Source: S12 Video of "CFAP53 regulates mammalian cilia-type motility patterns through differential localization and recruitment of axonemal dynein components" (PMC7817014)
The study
The authors ask how different types of motile cilia and flagella in the mouse come to move in different ways. They make mice lacking particular ciliary proteins and examine cilia of the embryonic node, trachea and brain ventricles, as well as sperm. One of these proteins is DNAH9, a heavy chain of the outer dynein arms, the motor complexes that drive ciliary movement.

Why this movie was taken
It is part of the description of Dnah9 knockout mice, made with CRISPR-Cas9 by deleting exon 30, in the region encoding the motor domains. It shows sperm from a Dnah9-/- male; a companion movie shows sperm from a Dnah9+/+ male. Single greyscale panel with no fluorescent marker, no printed clock and no scale bar. It was recorded at 200 frames per second and is played at 20 frames per second, so successive recorded frames are 5 ms apart (51 frames, about 0.25 s if none were dropped). The dark round spots in the background are not identified by the paper.

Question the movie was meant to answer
What is the motility of sperm from a male lacking DNAH9?

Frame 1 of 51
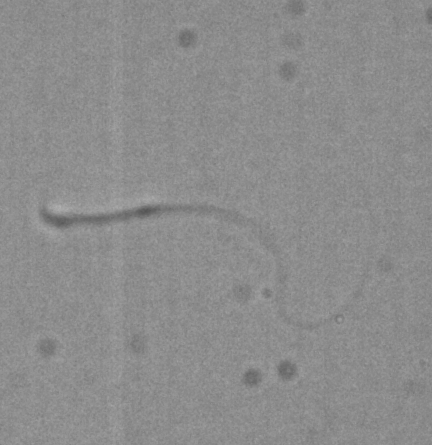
A single mouse sperm is on view, and its tail is a self-bending motor. The hooked head carries the nucleus, the thicker midpiece is wrapped in mitochondria, and the long principal piece tapers to the tip. A 9+2 axoneme runs along the whole flagellum. In motile sperm generally, dyneins on the outer doublets use ATP to slide neighbouring doublets. Because the doublets are anchored and linked, sliding becomes bending, and alternating activity on opposite sides sends waves toward the tip. Outer arms supply much of the power and set beat frequency. This male lacks DNAH9, one outer-arm heavy chain, so the question is whether the sperm flagellum needs it or whether other heavy chains, probably including the related DNAH17, suffice.

Here the head and midpiece lie nearly straight, while the principal piece curves one way and then reverses into a hook near its faint tip. The dark swelling behind the midpiece may be a retained cytoplasmic droplet or the midpiece–principal piece junction. Two opposing bends fit a wave caught mid-passage, but a stiff, immotile tail could hold the same shape. One frame therefore shows a full-length flagellum without saying whether its motors work; bends that move along the tail would.

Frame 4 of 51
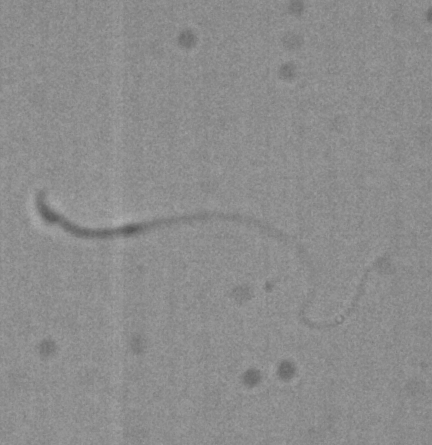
The flagellum is beating, so this DNAH9-deficient sperm still has working axonemal motors, and the stiff-tail reading of the first frame is ruled out. Within about 15 ms the nearly straight midpiece bends steadily, curving to the same side as the head's hook (a pro-hook bend), and the head tilts with it. Meanwhile the broad opposing bend in the principal piece moves toward the tip, and the most distal bend tightens as the end of the tail swings.

A new bend growing at the base while older ones travel onward is what alternating dynein-driven sliding should produce. A small particle beside the tail moves much less than either end of the cell, so flow or drift is unlikely to be bending it. The large background spots do not move at all and may not be in the fluid. The dynein arms that remain, probably including outer arms containing DNAH17, must be supplying the force, although inner arms also contribute in sperm generally. Whether the beat reverses regularly and at normal frequency needs a full cycle and comparison with the wild-type movie.

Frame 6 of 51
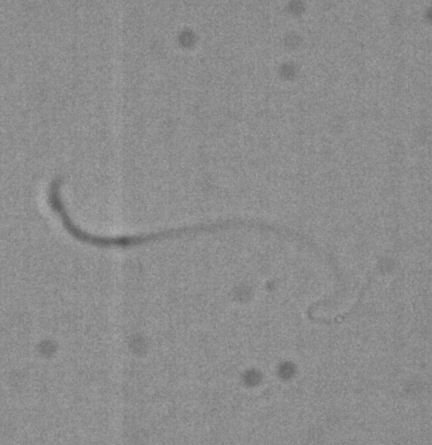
The surviving motors are still driving the pro-hook bend. Over these 10 ms the midpiece curves more deeply and the head swings toward the inside of the bend, while the midpiece's far end, marked by the dark swelling, shifts the opposite way. That counter-movement fits a free cell, in which the bending forces inside the flagellum must balance against viscous drag.

The opposing bend in the principal piece keeps moving tipward relative to the swelling, so it is travelling along the tail rather than being carried with the cell. Ahead of it, the distal bend closes into a narrow hairpin. The thin end probably folds this tightly because outer dense fibres and fibrous sheath taper in mouse sperm, leaving it more flexible, although projection of a tilted tail could exaggerate the fold.

The basal bend has grown for about 25 ms since the first frame without reversing, so the dyneins' switch to the opposite side has yet to be seen.

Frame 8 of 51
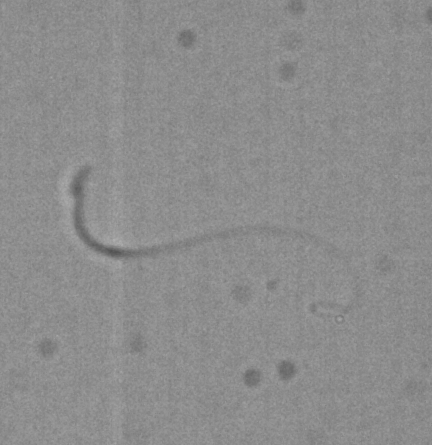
The basal bend is starting to travel, showing that the remaining dyneins can move an active region along the axoneme as well as build a bend at the base. Over these 10 ms the pro-hook bend still deepens to roughly a right angle, but its sharpest part moves away from the neck toward the far end of the midpiece, and the stretch just behind the head straightens. Sliding has probably begun to relax at the base while continuing further along, which may be the first step of the switch; an opposite bend there has not yet appeared.

The head swings further inward and the swelling moves outward, so the cell still counter-rotates. The opposing bend advances along the principal piece. Near the tip, the hairpin's turn stays almost in place while its two limbs close against each other, hiding the end segment; the thin tail is folding tightly there rather than clearly letting the bend run off its end.

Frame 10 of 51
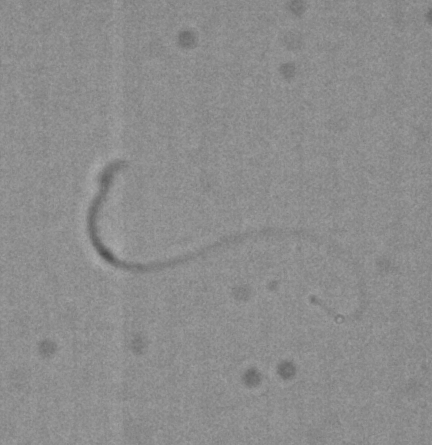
The surviving dyneins now carry the pro-hook bend out of the midpiece and into the principal piece. The dark swelling, which lay near the bottom of the curve, sits on its headward side by the end of these 10 ms, and the turn continues beyond it. The bend also deepens well past a right angle, so sliding is still adding curvature as the wave advances.

Behind the head, the neck and first part of the midpiece now look straight or very slightly bent the other way. That could be the first sign of the opposite dynein set taking over at the base, but the head's own curvature and tilt could mimic so small a reversal.

The opposing bend moves further tipward. The hairpin gives way to a single backward-pointing segment that ends in a compact dark dot where the hairpin turned, with no tail visible beyond. The flagellum there has probably turned to point along the viewing axis, the first sign that the distal beat leaves the plane. Without DNAH9, propagation therefore appears continuous along this flagellum at least as far as that turn.

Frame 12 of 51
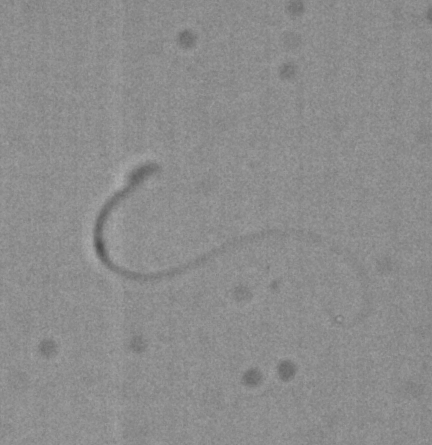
The dyneins are now adding most curvature around the midpiece–principal piece junction, and that bend is turning the whole front of the cell. Over these 10 ms the head swings further inward while the first part of the midpiece stays nearly straight, so the stiff front segment is probably being carried round by sliding further along rather than bending at the neck. The stretch at the dark swelling turns with it, and the principal piece curls more tightly beyond, so front and tail are now approaching a U.

The neck shows only a shallow notch, and the first part of the midpiece no clear opposite curve, so the hint of reversal in the last note remains unconfirmed.

The opposing bend creeps tipward. The dark dot at the visible end of the tail disappears within one frame and leaves a short, faint segment, while the broad arc before it stays put; the end of the tail is probably swinging through the viewing axis, so the beat is not strictly planar.

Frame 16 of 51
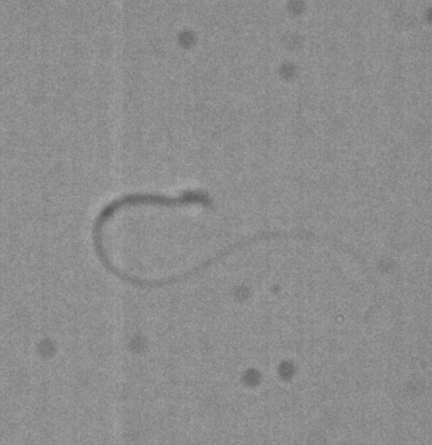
The beat is now moving this DNAH9-deficient sperm along its own curve. Over 20 ms the head and midpiece swing inward and forward while the dark swelling passes up and over the shoulder of the U, yet the U's outer edge and the opposing bend hardly move against the background. The pro-hook bend is therefore travelling tipward through the flagellum about as fast as the flagellum slides forward through it. That is how waves propel a slender cell when sideways drag exceeds lengthwise drag, so the remaining dyneins generate useful thrust here.

Behind the head, the shallow notch extends by the end into a slight opposite curve of the first part of the midpiece. This strengthens the case that the opposing dynein set is engaging at the base, though the bend is still small.

The faint end segment shortens gradually until only the arc of the opposing bend remains, as if the last part of the tail were tilting out of focus or the bend were nearing the tip.

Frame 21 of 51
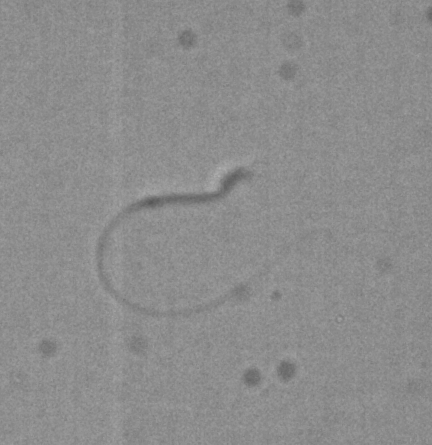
The dyneins have switched sides at the base, so this DNAH9-deficient flagellum can reverse its beat. Through the first 10 ms, the slight opposite curve behind the head deepens, confirming the earlier hint. The head's inward swing then stalls and, over the last 10 ms, becomes a rapid outward swing, leaving a sharp anti-hook bend. Its curvature lies across the neck and the very front of the midpiece, so sliding has probably begun to bend the axoneme itself, although some head tilt could exaggerate it. The swelling moves inward meanwhile, so the counter-rotation has reversed too.

The pro-hook bend now lies entirely in the principal piece, and the midpiece has straightened behind it. The U widens as its far limb moves outward, suggesting that curvature is spreading or relaxing as the bend travels. The faint distal tail keeps the older opposing bend, now close to its visible end.

The head swung inward for about 80–85 ms from the first frame. A full cycle should therefore be long, but the return stroke is needed to measure frequency.

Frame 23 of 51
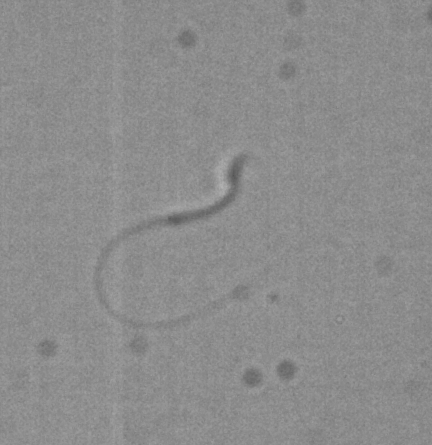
The opposing dyneins are now bending the midpiece itself, so the reversal is a true anti-hook bend of the flagellum rather than just a tilt of the head. Over these 10 ms the sharp bend at the neck opens into a smooth curve through the front half of the midpiece, while the head keeps swinging outward by roughly another 30°. Sliding has therefore probably spread from where it began, near the neck, along the axoneme.

The older pro-hook bend keeps moving tipward. The swelling moves forward and inward, leaving a longer, straighter stretch of principal piece before the U, whose outer edge again stays nearly in place. The limb beyond the bend also straightens. Two opposite bends therefore coexist, one growing at the base and one travelling, so this DNAH9-deficient flagellum still coordinates both sides of its beat.

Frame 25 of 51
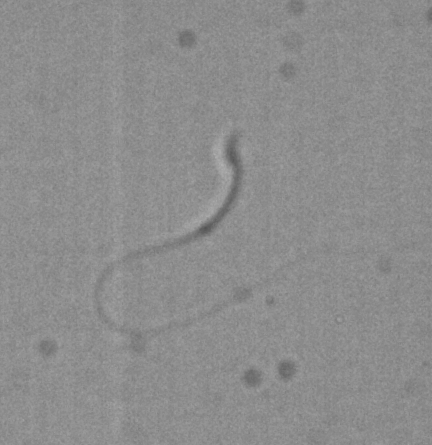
The anti-hook bend is now spreading tipward, so the opposing dyneins can propagate their own wave as well as start one. Over these 10 ms, curvature that was concentrated in the front half of the midpiece becomes a smooth arc along its whole length and begins to extend past the dark swelling, while the head swings outward by roughly another 25°. The stiff midpiece probably favours this broad curve over a sharp local kink.

The older pro-hook bend moves further along the principal piece, with more straightened tail between it and the swelling. Its near limb moves inward while its outer edge stays put, so the U narrows, reversing the earlier widening. The bend is probably entering a thinner, more flexible region, though pushing by the advancing near limb could also tighten it. Beyond it, the faint distal tail is traceable again as a long, gently curved limb; the old opposing bend is now shallow.

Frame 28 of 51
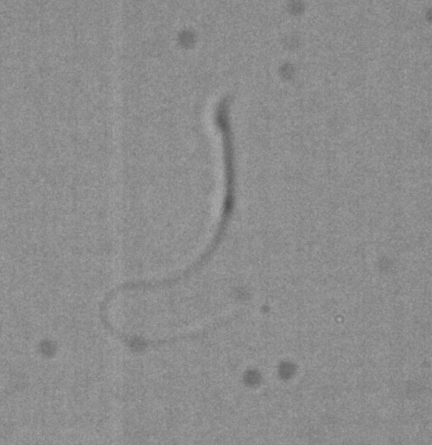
The remaining dyneins now carry the anti-hook bend out of the midpiece into the principal piece, as they did the pro-hook bend before it. Over these 15 ms its centre passes the dark swelling and the midpiece straightens behind it, keeping only a faint curve. The head's outward turn nearly stops, while the rear of the midpiece swings outward to line up behind it. Sliding at the base has therefore probably relaxed, but no new pro-hook bend is visible there yet.

The head also moves forward by about half a midpiece length. The older pro-hook bend shifts only slightly against the background as more principal piece is drawn forward through it, again consistent with thrust, though some of this advance may be lost later in the beat. The U keeps narrowing, and its far limb fades from view again.

The nearly straight midpiece, with opposing bends beyond, resembles the first frame, 135 ms ago. If a pro-hook bend begins soon, the beat would be roughly 7 Hz or slightly slower.

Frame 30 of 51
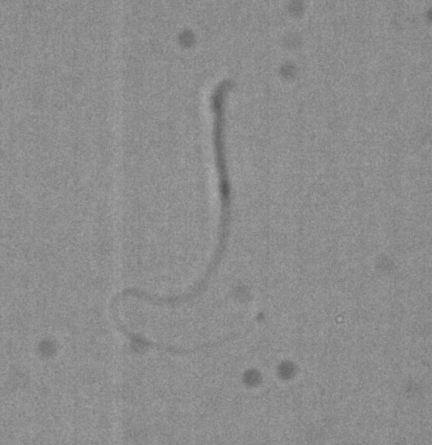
The basal dyneins appear to be switching back, so a second pro-hook bend is probably starting in this DNAH9-deficient flagellum. Over these 10 ms the midpiece loses its faint anti-hook curve and gains a very shallow one toward the hook side, while the head's outward swing ends. The curve is still small, and the clearer hook could reflect slight head roll, so the reversal needs its growth as confirmation.

The anti-hook bend moves further down the principal piece and tightens into a rounded corner, leaving a straighter stretch behind the swelling. The head advances by about another fifth of a midpiece length as the wave passes tipward. The older pro-hook bend now combines a tight turn with a shallower arc along the far limb, so its curvature is probably spreading toward the tip.

The head and midpiece are close to their starting shape after 145 ms, keeping the estimate near 7 Hz, but provisional until the new bend develops.

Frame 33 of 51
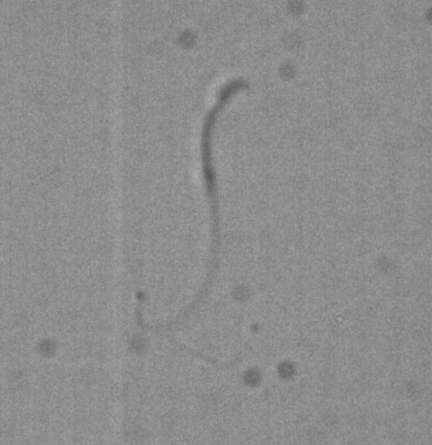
The basal dyneins have switched back, and the DNAH9-deficient sperm is building a second pro-hook bend. Over these 15 ms the midpiece's shallow curve deepens in every frame, the head swings about 30° toward its hook side, and the mid-midpiece and swelling move the opposite way. That growth confirms the reversal suspected earlier, so one full cycle is complete in roughly 145 ms, about 7 Hz. The outward head swing took about 55 ms against about 80–85 ms inward, so the two dynein sets probably act asymmetrically.

The anti-hook bend keeps travelling down the principal piece. At the older pro-hook bend, the apex becomes a dark dot and its link to the far limb fades. The tail there is probably turning along the viewing axis, as it appeared to do near the tip in the first cycle, so the distal beat is not planar. A second dot beside the end of the tail is a free particle, probably carried by the flow that the beat stirs up.

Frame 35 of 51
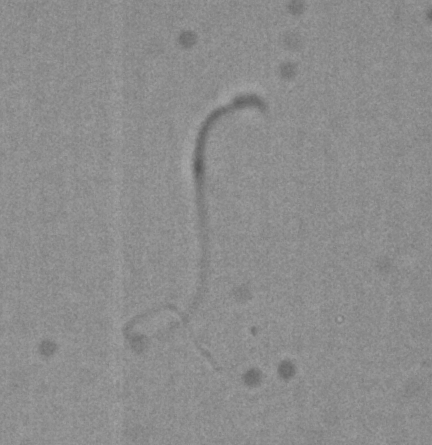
The second pro-hook bend is now building strongly, so the basal dyneins in this DNAH9-deficient sperm sustain sliding beyond the switch itself. In these 10 ms the head swings inward by another 30° or so, somewhat faster than in the preceding 15 ms. The midpiece bends smoothly while the swelling moves outward, repeating the counter-movement of the first stroke. A long stretch of principal piece straightens behind the swelling as the anti-hook bend moves further tipward.

The distal tail now appears as a closed loop. The principal piece curves into the loop's far limb, turns back along the headward limb and crosses itself before the faint end segment. Two parts of one tail can cross only at different depths, and the dark dot at the older bend gives way to the loop as it opens. The distal beat therefore has an out-of-plane component, and the older pro-hook bend has probably tilted so far that in projection it curves the opposite way.

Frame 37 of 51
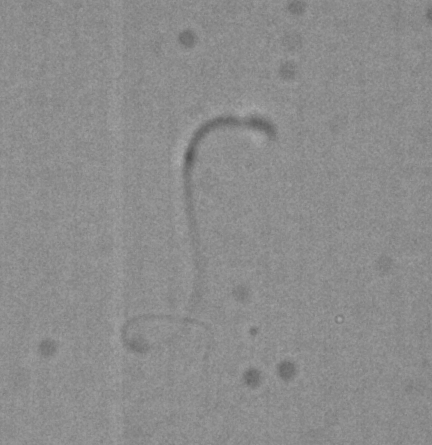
The second pro-hook bend is repeating the first, so the remaining dyneins give this DNAH9-deficient flagellum a regular cycle. Over these 10 ms the bend deepens to roughly a right angle and its strongest curvature moves into the rear half of the midpiece. The front half straightens behind the head, which swings inward by about another 30°. The swelling moves outward and slightly forward. The first bend reached this stage about 145 ms earlier, so a second point in the cycle supports about 7 Hz.

The anti-hook bend stays far down the principal piece, which now slants as its front is carried outward. In the distal tail, the loop's headward limb straightens and passes directly over or under the principal piece into the end segment, which swings round and fades. The headward limb is therefore the more distal one, and the crossing means that this part of the tail lies at a different depth from the principal piece, as an out-of-plane bend requires.

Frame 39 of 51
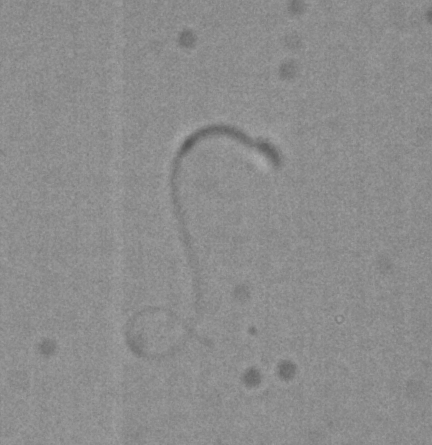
The remaining dyneins now carry the second pro-hook bend past the midpiece–principal piece junction. Over these 10 ms the turn deepens well beyond a right angle and extends past the swelling, while the head swings inward by roughly another 25°. The first bend reached this stage about 145 ms earlier, so a third matching phase supports a regular beat near 7 Hz. The swelling shifts forward around the curve and the principal piece behind it bows outward, whereas the tail near the anti-hook bend hardly moves. Behind the head, the first part of the midpiece is almost straight, with no clear new reversal.

The distal loop opens from a flattened oval into a near circle, and the end segment beyond the crossing shortens as the tail is drawn back through it. The whole loop now curves in the anti-hook direction, so the older pro-hook bend is no longer visible as such: it has probably been tilted out of the plane or has moved into the short end piece.

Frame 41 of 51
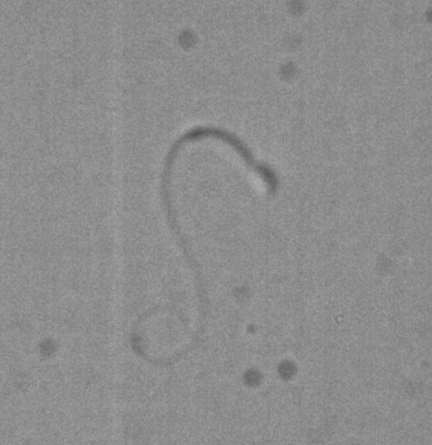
The surviving dyneins now concentrate the second pro-hook bend in the front of the principal piece. Over these 10 ms the swelling slides forward over the shoulder of the curve to lie on its headward side, while the principal piece behind it bows outward and rounds into a U. The head and nearly straight front of the midpiece swing inward by about another 20°, probably carried round by sliding further along. The same stage came 145 ms earlier, so the beat stays near 7 Hz. The neck again shows a notch, but no clear anti-hook curve follows it.

The anti-hook bend spreads along the distal principal piece and runs smoothly into the loop's far side. The end segment disappears because the tip is withdrawn to the near side of the crossing, leaving the tail's free end close to the principal piece. The anti-hook bend therefore now occupies nearly the whole distal tail.

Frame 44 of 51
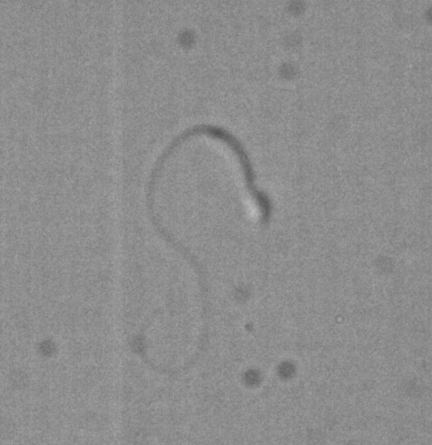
The surviving dyneins keep driving the second pro-hook bend down the principal piece, turning the front of the DNAH9-deficient sperm further and drawing it forward around its own curve. Over these 15 ms the head and front of the midpiece swing inward together by another 20° or so, while the swelling passes over the crest of the U. The crest barely moves against the background, as in the first stroke, but this time the principal piece also bows outward beyond it, so some of the dynein work goes into sideways displacement. The neck notch persists without a clear anti-hook curve in the midpiece, so the next basal switch is still unconfirmed.

The anti-hook bend still runs smoothly into the distal loop, whose headward limb draws away from the principal piece to leave an open J. With the tip pulled back, the tail no longer crosses itself. The older pro-hook bend is no longer seen and has probably run off the tip, unless the very end is out of focus.

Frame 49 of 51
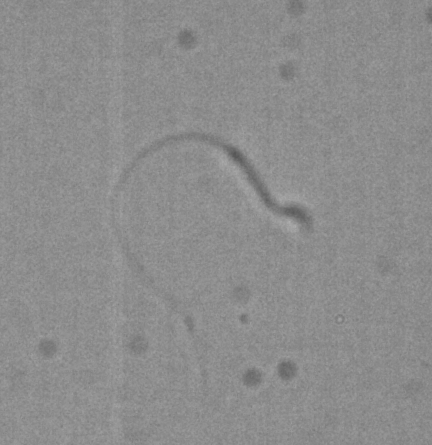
The basal dyneins in this DNAH9-deficient flagellum have switched sides again, so the neck notch of the last notes did lead into a second reversal. The head's inward swing stalls early in these 25 ms, then accelerates outward and leaves a sharp anti-hook bend at the neck, while the swelling moves inward as the counter-rotation reverses. This shape first appeared 140–145 ms ago, so the switch repeats on time and supports about 7 Hz. The inward stroke took roughly 75–80 ms, again longer than the outward one.

The midpiece straightens behind the pro-hook bend, now confined to the principal piece, whose U widens as its far side moves outward, as in the first cycle. The anti-hook bend moves tipward and the J unrolls until the distal limb looks nearly straight. At the end a strong dark spot marks the tail where that bend had reached, with a faint end segment beyond it. The bend has probably turned along the viewing axis there, as the distal bends did in the first cycle, so its apparent straightening need not mean that it has left the tip.

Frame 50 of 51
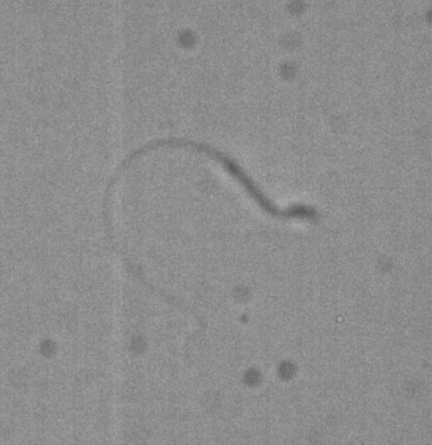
The opposing basal dyneins are now driving the second anti-hook stroke at speed. In 5 ms the head swings outward by about 20°, while the midpiece turns the same way by only about half as much. The neck bend therefore deepens as well as being carried round, and it begins to round into the first part of the midpiece, as expected if sliding is spreading tipward as in the first cycle. The swelling moves inward, continuing the counter-rotation.

The older pro-hook bend travels further down the principal piece, its crest receding from the head and its far side bowing outward. The dark spot on the distal tail weakens into a sharp fold, beyond which the end segment now points back. The spot was therefore tail turning along the viewing axis, and the anti-hook bend is still present near the tip.

Over about 1.7 cycles, this sperm without DNAH9 starts, propagates and reverses bends at about 7 Hz. DNAH9 is thus not essential for its beating; whether the beat is normal needs the wild-type movie and more cells.

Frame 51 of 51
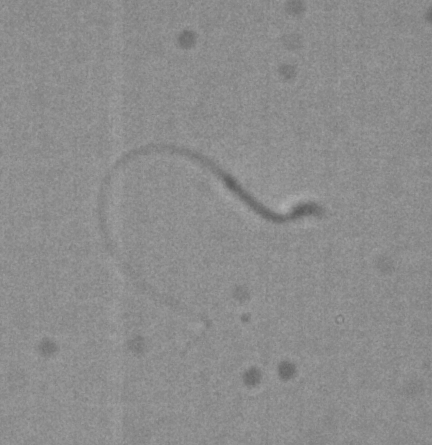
The opposing basal dyneins have now carried sliding from the neck into the midpiece, so the second anti-hook bend is spreading along the axoneme as the first did. In these 5 ms the sharp neck kink opens into a smooth curve through the front of the midpiece. The head swings outward by roughly another 15–25°, and the swelling moves inward. The first bend reached this stage about 140 ms earlier, in keeping with a beat near 7 Hz.

The older pro-hook bend moves further down the principal piece, its far side still bowing outward. The sharp fold near the tip persists with a dark spot at its turn and a short end segment pointing back, so the thin end still carries an anti-hook bend that is partly turned along the viewing axis.

To the end, this DNAH9-deficient flagellum repeats its cycle and propagates bends both ways. Other dyneins, probably including DNAH17-containing outer arms, must suffice for that; a subtler loss of speed or power cannot be judged from this cell alone.

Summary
A sperm tail bends because axonemal dyneins slide linked doublets. Alternating activity on the two sides sends opposite bends toward the tip. This DNAH9-deficient sperm does this throughout about 1.7 cycles in 250 ms.

From 0 ms the midpiece builds a pro-hook bend, which passes the midpiece–principal piece junction by about 45–55 ms. The base switches at about 75–100 ms, and an anti-hook bend spreads from the neck through the midpiece, entering the principal piece by about 135 ms. A second pro-hook bend starts near 145 ms and passes the same stages until the base switches again at about 220–240 ms. A second anti-hook bend is spreading when the movie ends. Matching stages recur after 140–150 ms, about 7 Hz.

The first pro-hook bend stays almost still against the background while the flagellum slides forward through it, a sign of thrust. The head also turns further inward than outward, so much of the visible movement over one cycle is turning. Near the tip, bends fold tightly, turn end-on and once make the tail cross itself, so the distal beat is not planar. Inner arms and the remaining outer arms, probably containing DNAH17, a testis-specific heavy chain found in sperm flagella (PMC7041708), must supply the force.

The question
This sperm is motile: without DNAH9 its flagellum starts, propagates and reverses large bends at about 7 Hz. The movie answers that clearly for one cell. Frames 1–12 show the first pro-hook bend growing and travelling, frames 21–28 the reversal and its propagation, frames 30–41 the repeated stroke, and frames 49–51 the second reversal.

The single sperm in the companion wild-type movie beats at about 6 Hz, with large alternating bends and the same end-on folding of the distal tail. The mutant cell is therefore no slower than that control, and its non-planar tip is not peculiar to the mutant. DNAH9 is not essential for beating in this mouse cell. One cell of each genotype cannot exclude a modest loss of power, speed or motile fraction, and neither movie shows which dyneins compensate or whether mouse sperm normally use DNAH9. In men, DNAH9 variants have been linked to severe asthenozoospermia (PMC7896388), so the two species may differ or those cases may have other contributors.

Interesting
1. The beat is biased toward the hook side. Inward head swings last about 75–85 ms against 55 ms outward, and the cell turns by roughly 80–90° between frames 1 and 28, almost one cycle. The hook stays on the same side throughout, so the cell does not roll; in other mouse sperm, an asymmetric beat without rolling gives circular paths (PMC4354980). Calcium or capacitation state could bias the dyneins, as could contact with glass. I am confident of the turn but not the cause. Tracking many sperm of both genotypes, with calcium controlled, would test it.

2. A dark swelling stays at the rear of the midpiece in every phase. It could be a retained cytoplasmic droplet, suggesting incomplete maturation, or simply the junction. The wild-type cell shows a small contrast step at its junction, but its optical contrast differs too much to decide. Electron microscopy or septin staining of the annulus, in both genotypes, would distinguish them.

3. A small particle near the tail drifts back and forth by up to about half a midpiece length while the larger spots stay fixed. Flow from the beat probably moves it. The fixed spots may be attached or on the optics, so they say little about drift. Tracer beads would test this.

